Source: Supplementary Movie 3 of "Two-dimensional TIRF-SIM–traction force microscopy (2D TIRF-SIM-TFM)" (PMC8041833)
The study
The authors combine fast super-resolution TIRF-SIM imaging with traction force microscopy, in which cells sit on a soft elastic gel coated with fluorescent beads and bead displacements are used to calculate the forces the cells exert. They test the method on several living cell types.

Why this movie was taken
It is the raw imaging for the immune-cell test. A living rat basophilic leukaemia (RBL-2H3) cell, a mast cell model, is on a 10 kPa silicone gel coated with IgE, which engages the cell's Fcε receptor and activates it. Cyan: Lifeact-citrine, marking F-actin. Magenta: 40 nm beads on the gel surface (about 15 per µm²). Left: TIRF-SIM, imaging a thin layer at the cell–gel interface. Right: the same field as wide-field (WF), made by averaging the nine raw images behind each TIRF-SIM frame. One frame every 4 s (0.25 fps); the printed clock runs from 0 to 196 s. Scale bar 10 µm.

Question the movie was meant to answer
How do F-actin at the cell's lower surface and the beads in the gel behave over time on the IgE-coated gel, and what can be seen in each imaging mode?

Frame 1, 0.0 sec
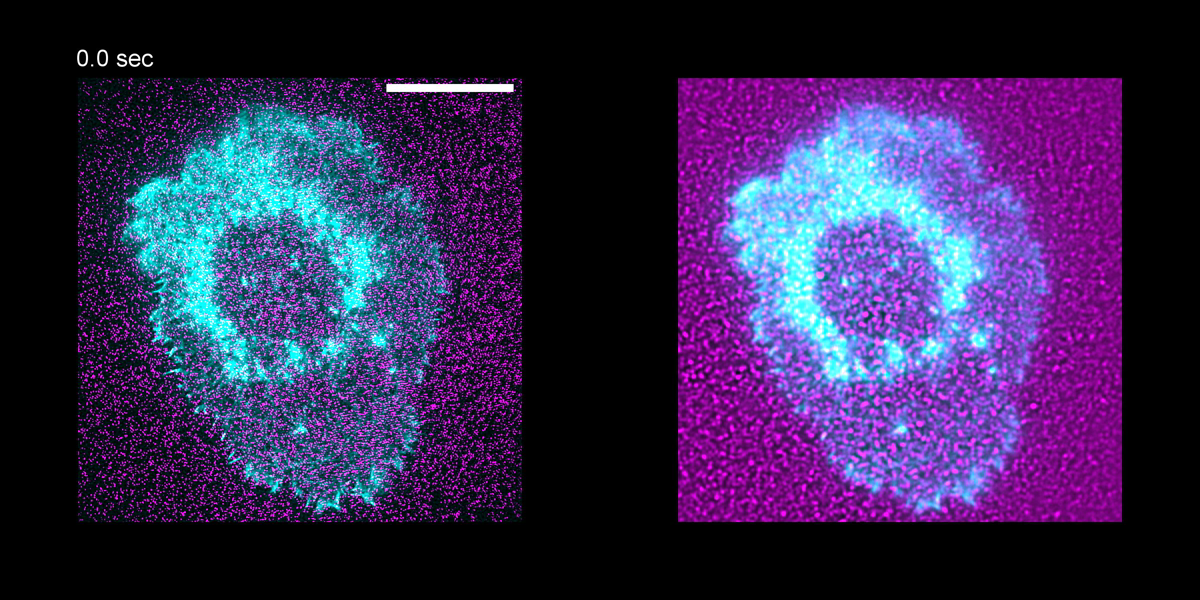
This mast cell has already spread on the IgE-coated gel and built a ring of F-actin against it. IgE normally sits in Fcε receptors and waits for antigen to crosslink it; here the IgE is fixed to the gel, so the receptors bind and probably cluster wherever the membrane touches. In mast cells generally, receptor signalling through Lyn and Syk drives actin assembly, spreading and granule release, while polymerisation and myosin can push and pull on the substrate. Any such force should shift the beads in the 10 kPa gel, so the experiment tests whether actin dynamics and gel deformation move together.

Lifeact shows a dense ring around an actin-poor centre about 10 µm wide, in a footprint roughly 25 by 32 µm. The centre is not empty: dozens of dim actin puncta dot it. In RBL cells on IgE-coated glass, central actin disassembles about 200–500 s after contact, in zones that coincide with granule secretion, and later reassembles (PMC6405992), so this cell has probably reached that open stage; granules are unlabelled here. The ring is lopsided: it merges with a broad actin-rich lamella on one side and breaks into patches on the other, where the lamella is thin. Short spikes at the margin are probably filopodia or retraction fibres. TIRF-SIM sharpens these spikes and most beads, which wide-field blurs. One frame cannot show flow or force.

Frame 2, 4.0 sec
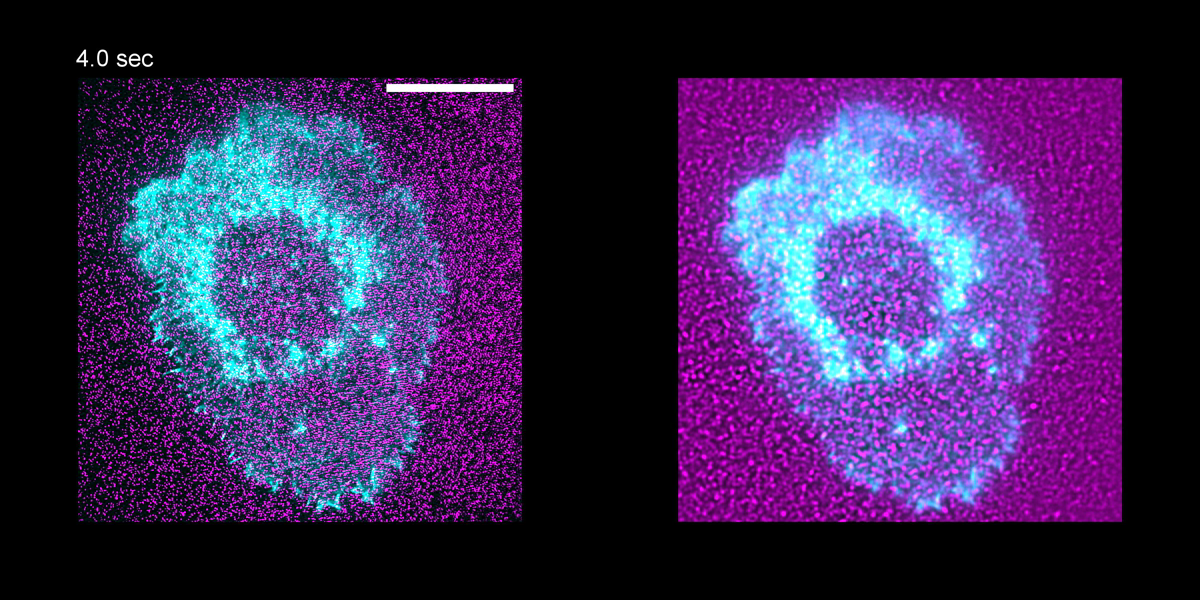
The mast cell holds its actin architecture over these 4 s: the ring, the separate patches along its broken side and the marginal spikes all keep their places, and the central clearing neither opens nor closes. Within the ring and the broad lamella, Lifeact texture varies slightly, but no more than frame-to-frame flicker. The ring is therefore stable on this timescale, although its filaments may still be turning over. Lamellar actin in other spreading cells typically flows inward at about 1–5 µm per minute, or roughly 0.1–0.3 µm here, so flow could be under way without being obvious yet.

The beads look brighter and denser in TIRF-SIM, most clearly on the bare gel beside the thin lamella. Because this extends well beyond the cell, it probably reflects focus or illumination rather than traction; force would be read from bead displacement, and no coherent shift toward or away from the cell is evident.

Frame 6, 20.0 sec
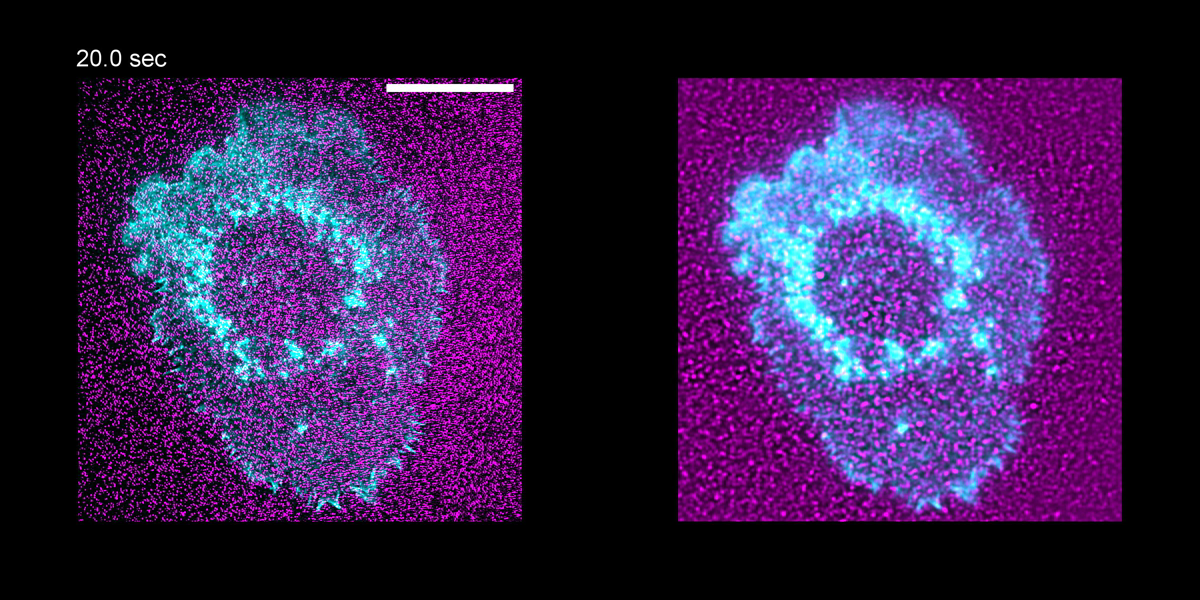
The mast cell appears to be losing F-actin, or contact-zone actin, from the broad lamella while keeping its ring, so the two become easier to tell apart. Between the ring and the lobed margin, Lifeact fades progressively and the ring narrows to a chain of dense clumps, with its diameter and central clearing unchanged. The lamella thins in wide-field too, while its outer lobes keep curved, actin-rich rims.

Probably the lamellar network is disassembling or lifting off the gel faster than it is replaced, while continued Arp2/3 assembly sustains the clumps. Photobleaching or a small focus change could contribute: the ring is bright enough for the display to hide some loss, and the marginal spikes look sharper. The spikes hold their positions, so the footprint is neither clearly spreading nor retracting. Bead brightening beside the cell still extends across bare gel, and no coherent displacement shows by eye, though submicron traction could escape notice.

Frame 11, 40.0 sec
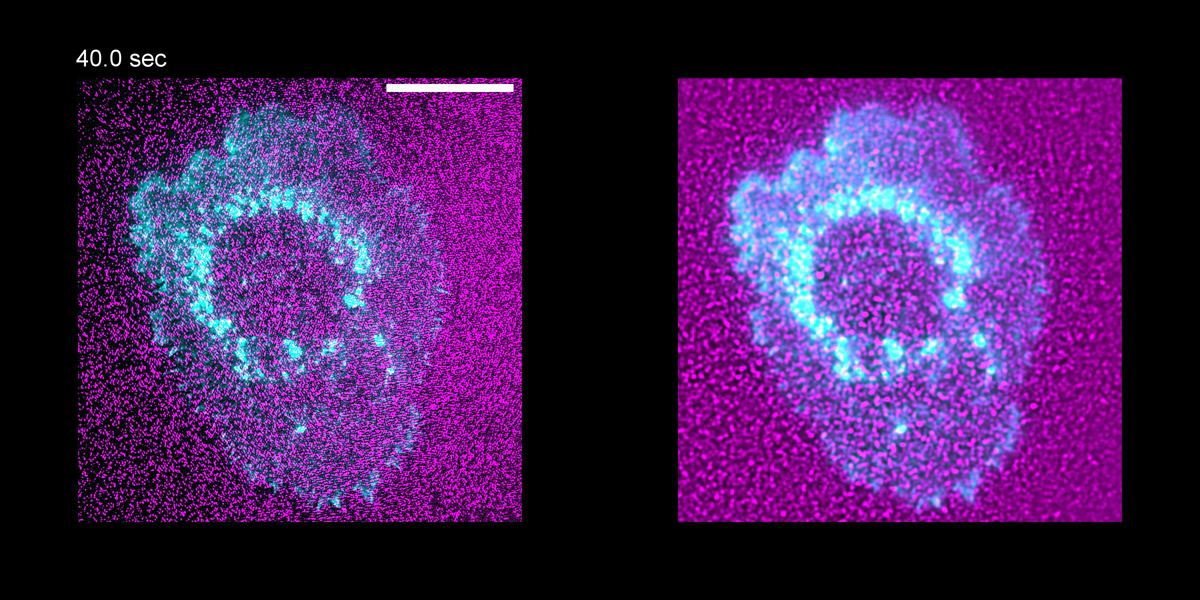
The mast cell holds its ring while the lamella stays depleted of F-actin. By 40 s Lifeact on the lobed side is roughly a fifth (wide-field) to a third (TIRF-SIM) below its starting level. The ring lost signal too and levels off from about 28 s, so actin is not visibly moving from lamella into ring; a diffuse network has probably been disassembled across the contact. Lifeact now separates into distinct clumps along the broken side, while the ring's diameter and cleared centre hold. The clumps outlast the diffuse actin between them, suggesting sites where continued assembly, perhaps receptor-driven, balances disassembly.

At the lobed margin, an F-actin focus brightens in the notch beside the uppermost lobe from about 32 s and persists. Uniform bleaching or defocus would not produce this local gain, so some actin remodelling is real. The neighbouring lobes may have drawn in by about half a micron, probably through local retraction or ruffling.

The marginal spikes keep their places in the Lifeact signal, slightly softened; they only seem to fade because brighter beads mask them, so the cell has not withdrawn them. Bead brightness rises across bare gel and is not evidence of traction. No coherent bead displacement is apparent by eye.

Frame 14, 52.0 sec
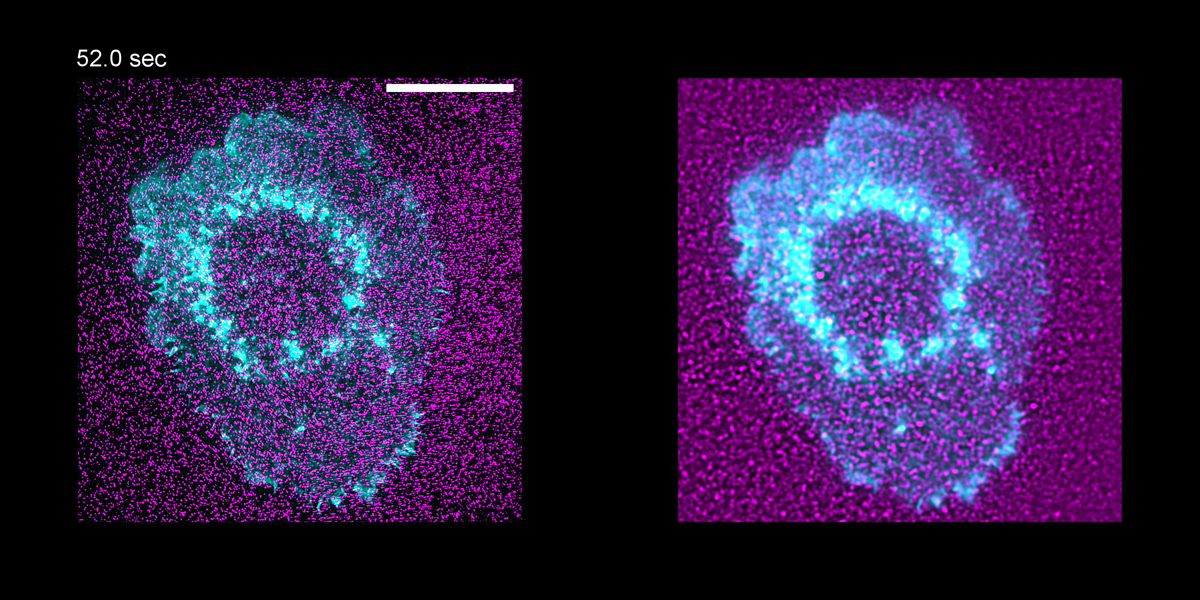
The mast cell keeps its ring, central clearing and footprint in place while remodelling small actin foci. The focus in the notch of the lobed margin, which had brightened by 40 s, loses its prominence. The isolated spot beneath the thin lamella dims by about a fifth, while a clump just outside the broken side of the ring becomes larger. At the far tip of the thin lamella, actin between the spikes joins into a more continuous rim. These opposite local changes suggest short-lived assembly, probably turning over within tens of seconds through nucleation and cofilin-driven disassembly, while the ring as a whole persists.

Diffuse Lifeact across the lamella does not recover: it stays as low as at 40 s. It looks stronger only because the beads dim over the whole field, bare gel included, and stop masking it. The earlier lamellar thinning is therefore mostly a real loss of contact-zone actin, and the marginal spikes were present throughout. The beads show no coherent displacement by eye, so traction remains unresolved.

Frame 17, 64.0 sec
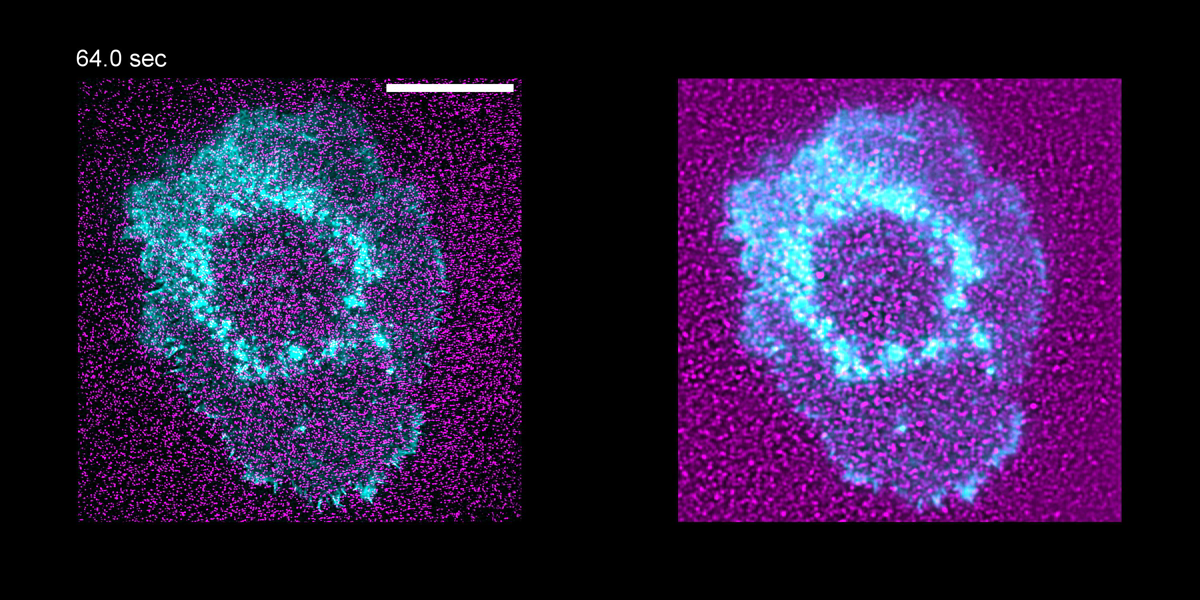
The mast cell is now adding F-actin locally, most strongly in the broad lamella just outside the ring on the lobed side. Lifeact there rises by about a quarter, mainly from about 60 s, and fills the notch beside the uppermost lobe, so the ring's outer border blurs into a dense, granular network while its inner border and cleared centre hold. A clump also grows outward from the ring's thin-lamella side, and patches along the broken side join into a more continuous arc.

The gain is uneven, with the isolated spot under the thin lamella dimming further, so a focus change alone is unlikely to explain it. Renewed branched-actin assembly, perhaps driven by receptor signalling, is a plausible cause, although lamella settling closer to the gel could contribute. The earlier lamellar loss is therefore reversible.

At the next notch along the lobed margin, a faint bulge appears beyond the dense actin from 56 s and widens by 64 s, probably a new, actin-poor protrusion. Along the thin side, part of the margin gains a more continuous actin rim behind its spikes, with little net advance. Beads nearby show no coherent displacement by eye, so this remodelling cannot yet be tied to traction.

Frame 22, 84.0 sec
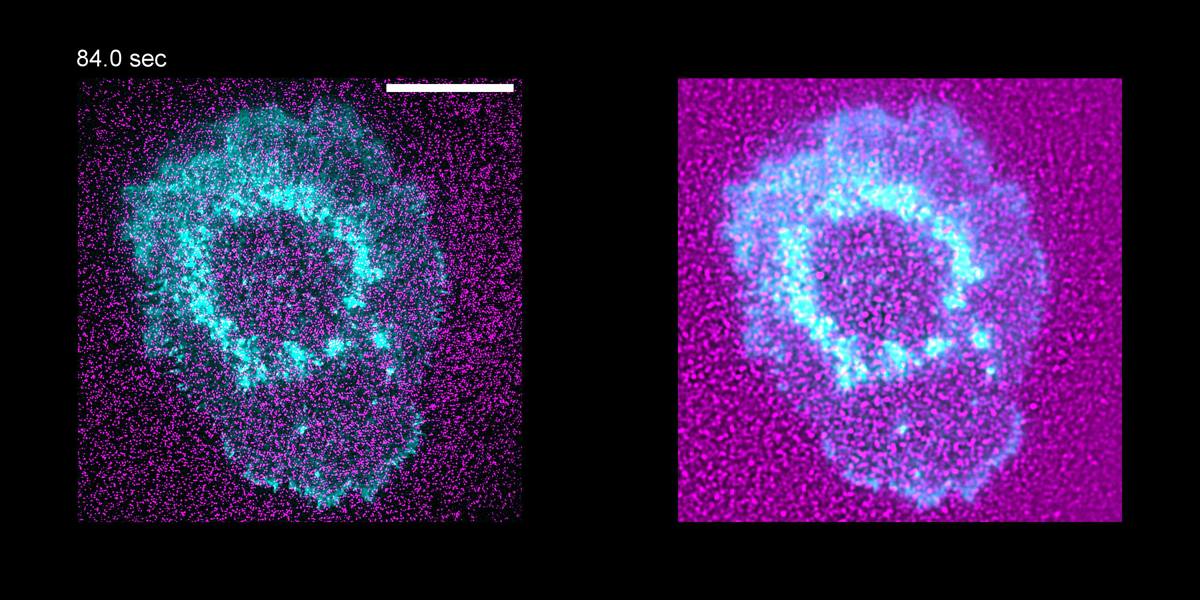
The mast cell pushes a thin, actin-poor sheet out across the gap between its lobes. Faint Lifeact spreads from the small bulge seen at 64 s, and by 84 s the sheet spans about 6 µm of the notch and reaches about 2 µm beyond the dense network. Its evenness suggests a lamellipodium with sparse filaments, or membrane not yet pressed fully onto the gel. The margin near the uppermost lobes also advances on the side facing the thin flank, so the cell is spreading again in places rather than merely reshuffling actin. Spreading of this kind usually needs branched assembly at the leading edge, but no nucleator is labelled here.

Behind the sheet, the newly added lamellar actin persists: single bright granules dim and a short streak in the upper lobe fades, but the total between ring and lobed margin does not fall. Along the ring's broken side, patches become fuller while gaps remain, supporting semi-stable assembly sites. The cleared centre keeps its size.

At the tip of the thin lamella the actin rim widens between its spikes, which therefore stand out less. Beads show no coherent displacement by eye, even near the new sheet, so this spreading cannot be linked to traction.

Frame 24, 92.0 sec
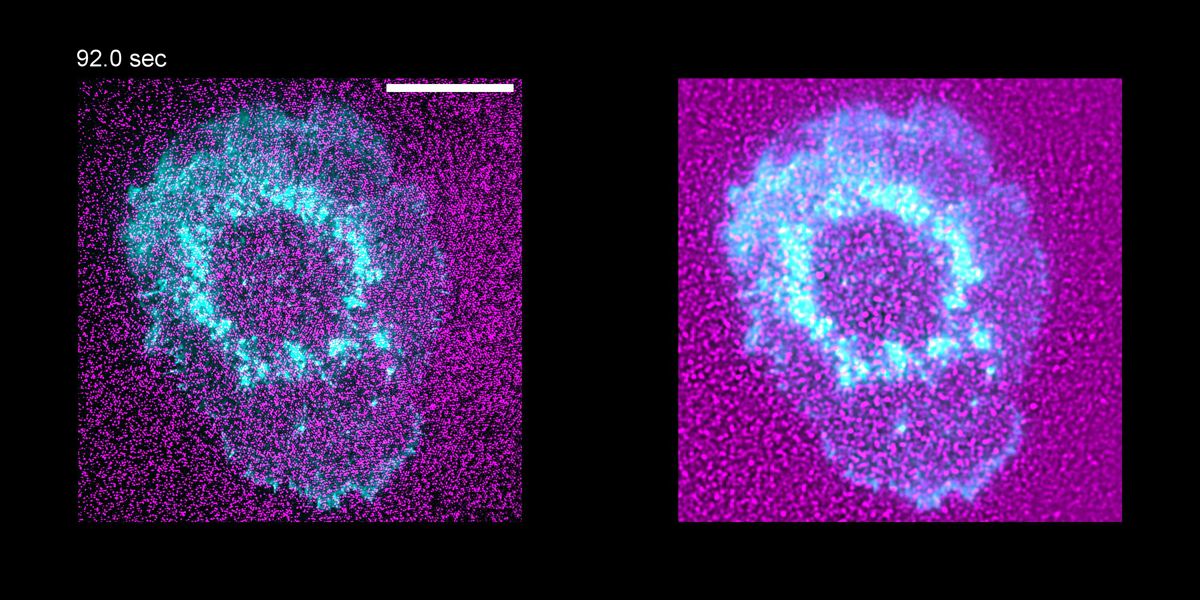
The mast cell holds its ring, central clearing and overall footprint over these 8 s while its new notch sheet begins to build an edge. Lifeact draws a faint curved line along the sheet's outer border by 88–92 s, leaving the middle of the sheet dark. This fits filaments assembling at the advancing membrane, although a ruffled or closely pressed edge could look the same. The adjacent lobe, on the flank beside the ring, begins to spread as well: a smooth fringe moves its margin out by nearly half a micron. Short actin streaks stand out below the lobes.

A small focus between the broken side of the ring and the thin lamella also brightens, probably through local assembly far from the spreading edge.

The ring's clumps on the thin-lamella side and the marginal spikes stay in place. They look less solid mainly because bead signal rises under that side of the cell and over adjacent bare gel, masking them, with slight defocus; this is not ring disassembly or spike retraction. The beads show no coherent displacement by eye, leaving traction unresolved.

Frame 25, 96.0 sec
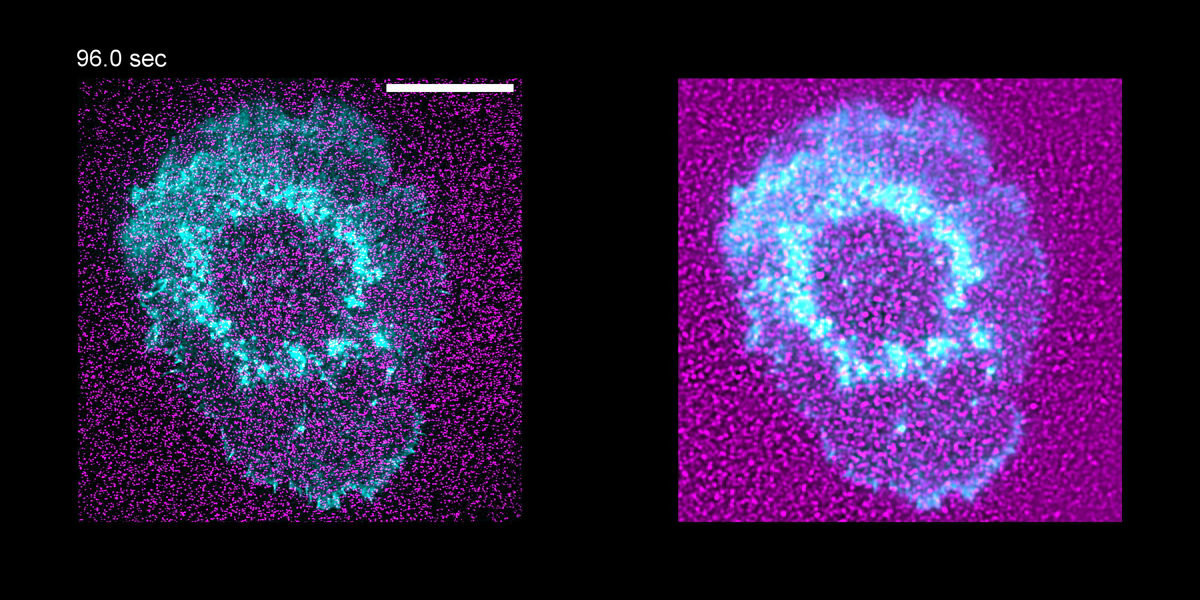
The mast cell leaves its contact-zone actin essentially unchanged over these 4 s. The ring clumps, gaps, cleared centre and most of the margin keep their places, and the small foci between the ring's broken side and the thin lamella persist. The thin sheet still bridges the notch, but its outer border looks less smooth, so it may be ceasing to spread.

The clumps that looked less solid at 92 s are crisp again with the same outlines. Bead signal falls at the same moment across bare gel while Lifeact sharpens everywhere, so this is recovered focus and less masking by beads rather than new polymerisation. The marginal spikes were present in the Lifeact signal throughout. The ring had therefore not disassembled and the spikes had not retracted. The ring sites persist through this interval, although filaments within them may be turning over. The beads show no coherent displacement by eye, and their brightness change says nothing about traction.

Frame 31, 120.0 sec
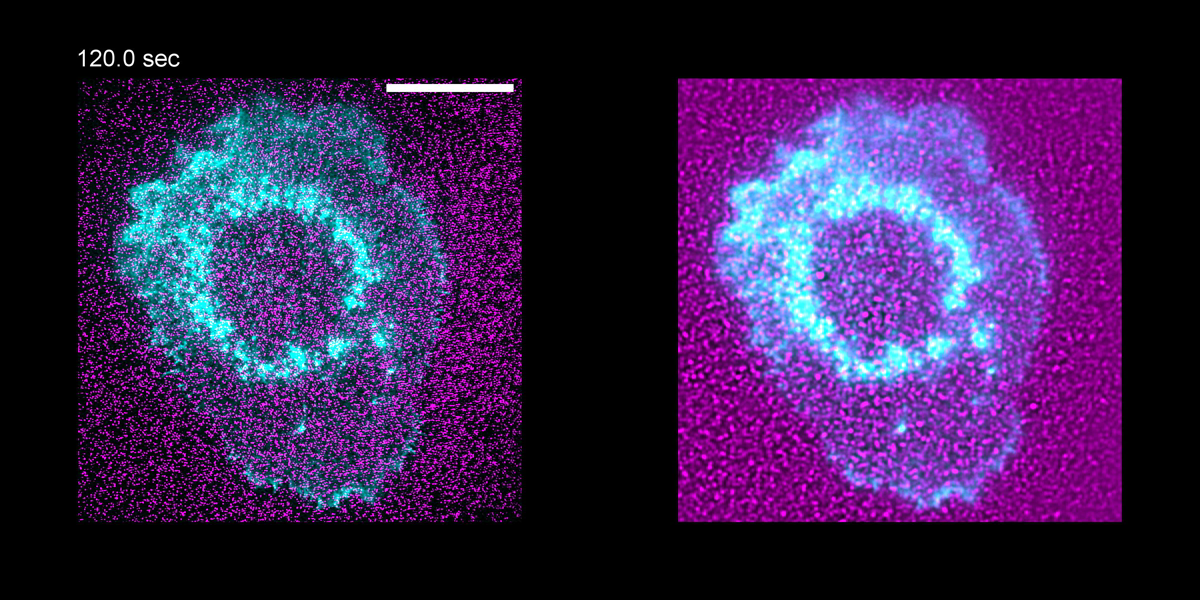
The mast cell withdraws its thin notch sheet and replaces it with a dense F-actin edge. The sheet breaks up between 96 and 104 s, leaving small tags beyond a margin that steps back about half a micron, while the lamella behind it shows a coarse filament meshwork. Probably the protrusion lost adhesion or actin support and folded or retracted; unlabelled membrane lifting off the gel would look similar.

Lifeact then strengthens, first in the lobe flanking the ring at about 100–108 s, then along the collapsed notch edge from about 108–112 s. By 120 s both are nearly as bright as the ring in TIRF-SIM and wide-field. This fits new branched assembly at the membrane, or actin compacted by the retraction. The sequence hints at a lateral wave, but one pass cannot establish it.

The lobe flanking the ring behaves oppositely: its smooth, sparse fringe keeps advancing, by about a micron since 96 s. Neighbouring stretches of one margin therefore protrude and retract independently.

On the cell's opposite flank, a thin actin rim becomes more continuous with little net advance. The ring keeps its cleared centre, and its broken side fills slightly. The beads show no coherent displacement by eye.

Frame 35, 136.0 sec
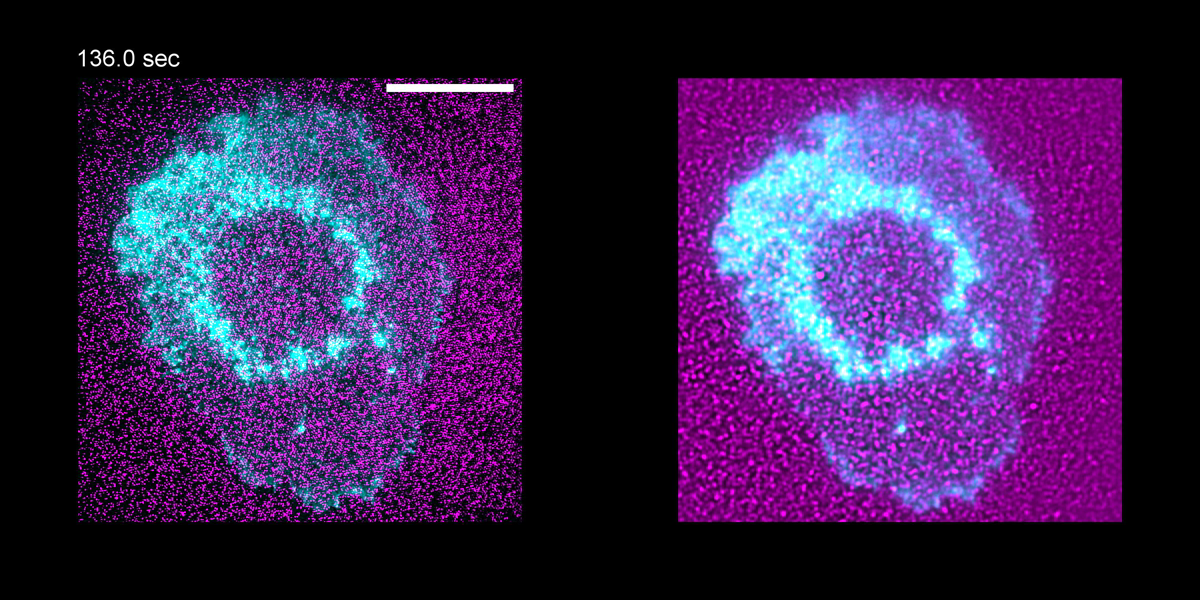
The mast cell fills its spreading lobe with F-actin, joining the separate dense sites at the lobed margin into one actin-rich sheet that reaches back to the ring. The fringe that had spread with little actin gains Lifeact gradually from about 124 s and most strongly by 136 s, in both imaging modes; across the lobed lamella the signal rises by about a quarter. Here protrusion came first and dense actin followed, which could mean that branched assembly consolidates membrane already on the gel, or that the lobe pressed closer to it. The notch's edge also bulges out by roughly a micron. The earlier sites stay bright as their neighbours fill, which fits a widening assembly zone better than the travelling lateral wave I suggested at 120 s.

The gain is regional: the uppermost lobes stay sparse, apart from a streak near the notch. On the opposite flank the thin rim becomes patchier, and a small point begins to push out between the spikes from about 132 s. Bead signal rises across bare gel at 136 s, so focus may exaggerate the rim loss. The ring's inner border and cleared centre persist. Beads show no coherent displacement by eye, even beneath this dense actin.

